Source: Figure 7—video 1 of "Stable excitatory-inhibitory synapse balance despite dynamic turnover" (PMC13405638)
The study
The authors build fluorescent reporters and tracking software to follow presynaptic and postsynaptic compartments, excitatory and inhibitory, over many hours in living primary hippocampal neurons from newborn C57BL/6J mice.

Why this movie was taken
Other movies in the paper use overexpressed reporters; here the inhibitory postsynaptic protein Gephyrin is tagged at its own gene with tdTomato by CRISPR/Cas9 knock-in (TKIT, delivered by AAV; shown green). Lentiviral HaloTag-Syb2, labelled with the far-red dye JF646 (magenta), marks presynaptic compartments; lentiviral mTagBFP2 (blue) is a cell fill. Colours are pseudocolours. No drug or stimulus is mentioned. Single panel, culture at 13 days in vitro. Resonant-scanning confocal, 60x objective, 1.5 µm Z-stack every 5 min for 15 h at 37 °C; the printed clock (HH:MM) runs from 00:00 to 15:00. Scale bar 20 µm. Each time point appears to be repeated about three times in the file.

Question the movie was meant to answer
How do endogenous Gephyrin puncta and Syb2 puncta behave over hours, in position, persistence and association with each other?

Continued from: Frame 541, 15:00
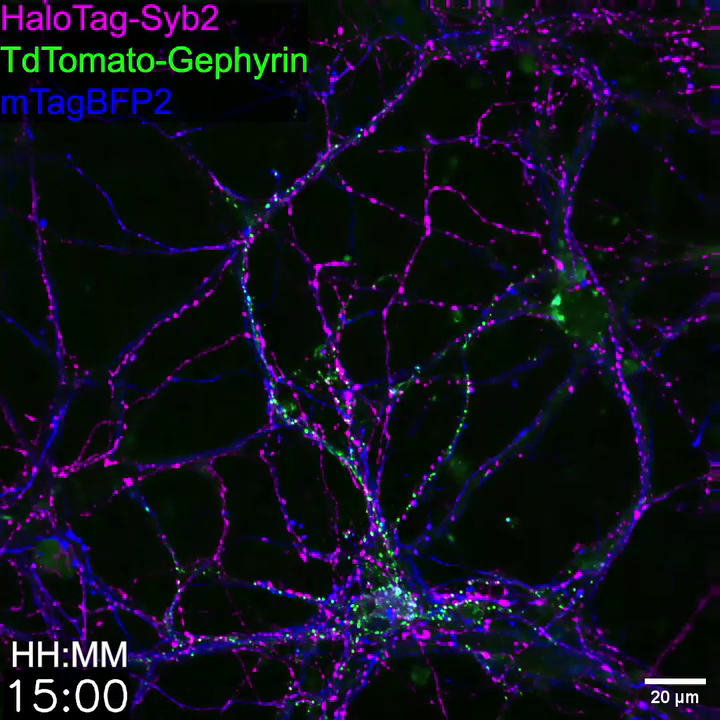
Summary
At inhibitory synapses, Gephyrin holds GABA receptors opposite axon terminals, while Syb2 marks vesicle membrane in both excitatory and inhibitory axons. In this 13-day network, established sites of both kinds mostly kept their places while a few axons grew. One Syb2-rich axon reached a crossing fibre by about 00:20, paused for about 25 minutes, then pushed on and bridged about 25 µm to a second fibre by 02:35. The bridge stayed attached to the end, although its Syb2 thinned and refilled within 15-30 minutes, again and again. Small protrusions came and went at its middle until one became a stub at 11:45 and then a branch, which met a thin beaded axon by 13:45 and probably followed it to a neurite bundle. An mTagBFP2-filled neurite with little Syb2 grew about 100 µm from 05:30 to 10:50, joining an axon on the way and entering the main dendrite bundle. Gephyrin rows kept their overall order, but detected clusters fell by about a quarter, and no new cluster clearly marked the new contacts.

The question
The movie answers much of this. Position: about 60-70% of early Gephyrin clusters and about 60-65% of early Syb2 puncta had a counterpart within 1 µm after 15 hours, against 10-16% expected by chance, so neither marker is clearly the steadier. Persistence: Gephyrin detections fell by about a quarter while Syb2 numbers stayed level; surviving Gephyrin clusters kept about 95% of their brightness, so bleaching explains little, though merging and depth shifts remain possible. In the paper's movie with overexpressed tdTomato-Gephyrin, the two markers also persisted about equally (each near half), and Gephyrin detections also declined. Association: on the main dendrite 30-38% of Gephyrin clusters had Syb2 within 1 µm, over twice the chance level. Of 61 very persistent clusters paired at the start, about three quarters were paired at the end and half at all ten times checked. This supports lasting pairs, but crowding and sampling leave individual identities uncertain, and transmission needs functional recording. In slice cultures about 80% of inhibitory boutons persist for hours while their size fluctuates (PMC3693093), which fits a stable place with a changing content.

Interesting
1. Contacts have different outcomes: a 25-minute pause (00:20), a hold lasting to the end (02:35), and turning to follow another axon (mTagBFP2-filled neurite, 08:10; probably the branch, 13:45). Adhesion may set which occurs. The outcomes are clear, the cause is not. Test: block candidate adhesion molecules and measure pause times, with actin and microtubule reporters.

2. Syb2 in the bridge moves in packets, one of which passed the far contact at 05:20-05:45, so spots need not be boutons. In other developing axons, vesicles in new boutons are also mobile over tens of minutes (PMC3512030). I am fairly confident, since neighbouring axons stay sharp meanwhile. Test: photoactivate Syb2 to follow its transport, and co-label an active-zone protein such as Bassoon.

3. The branch left the bridge close to where the growth cone had forked at 02:20-02:25, and protrusions recurred there at 07:15, 10:10 and 11:20. The site may have kept a mark of that fork, such as a cytoskeletal remnant, though chance is possible. A collateral is more likely than a second axon. Test: sparse single-axon labelling with a microtubule-tip marker, then post-hoc Bassoon, VGAT and Gephyrin staining at the contact.

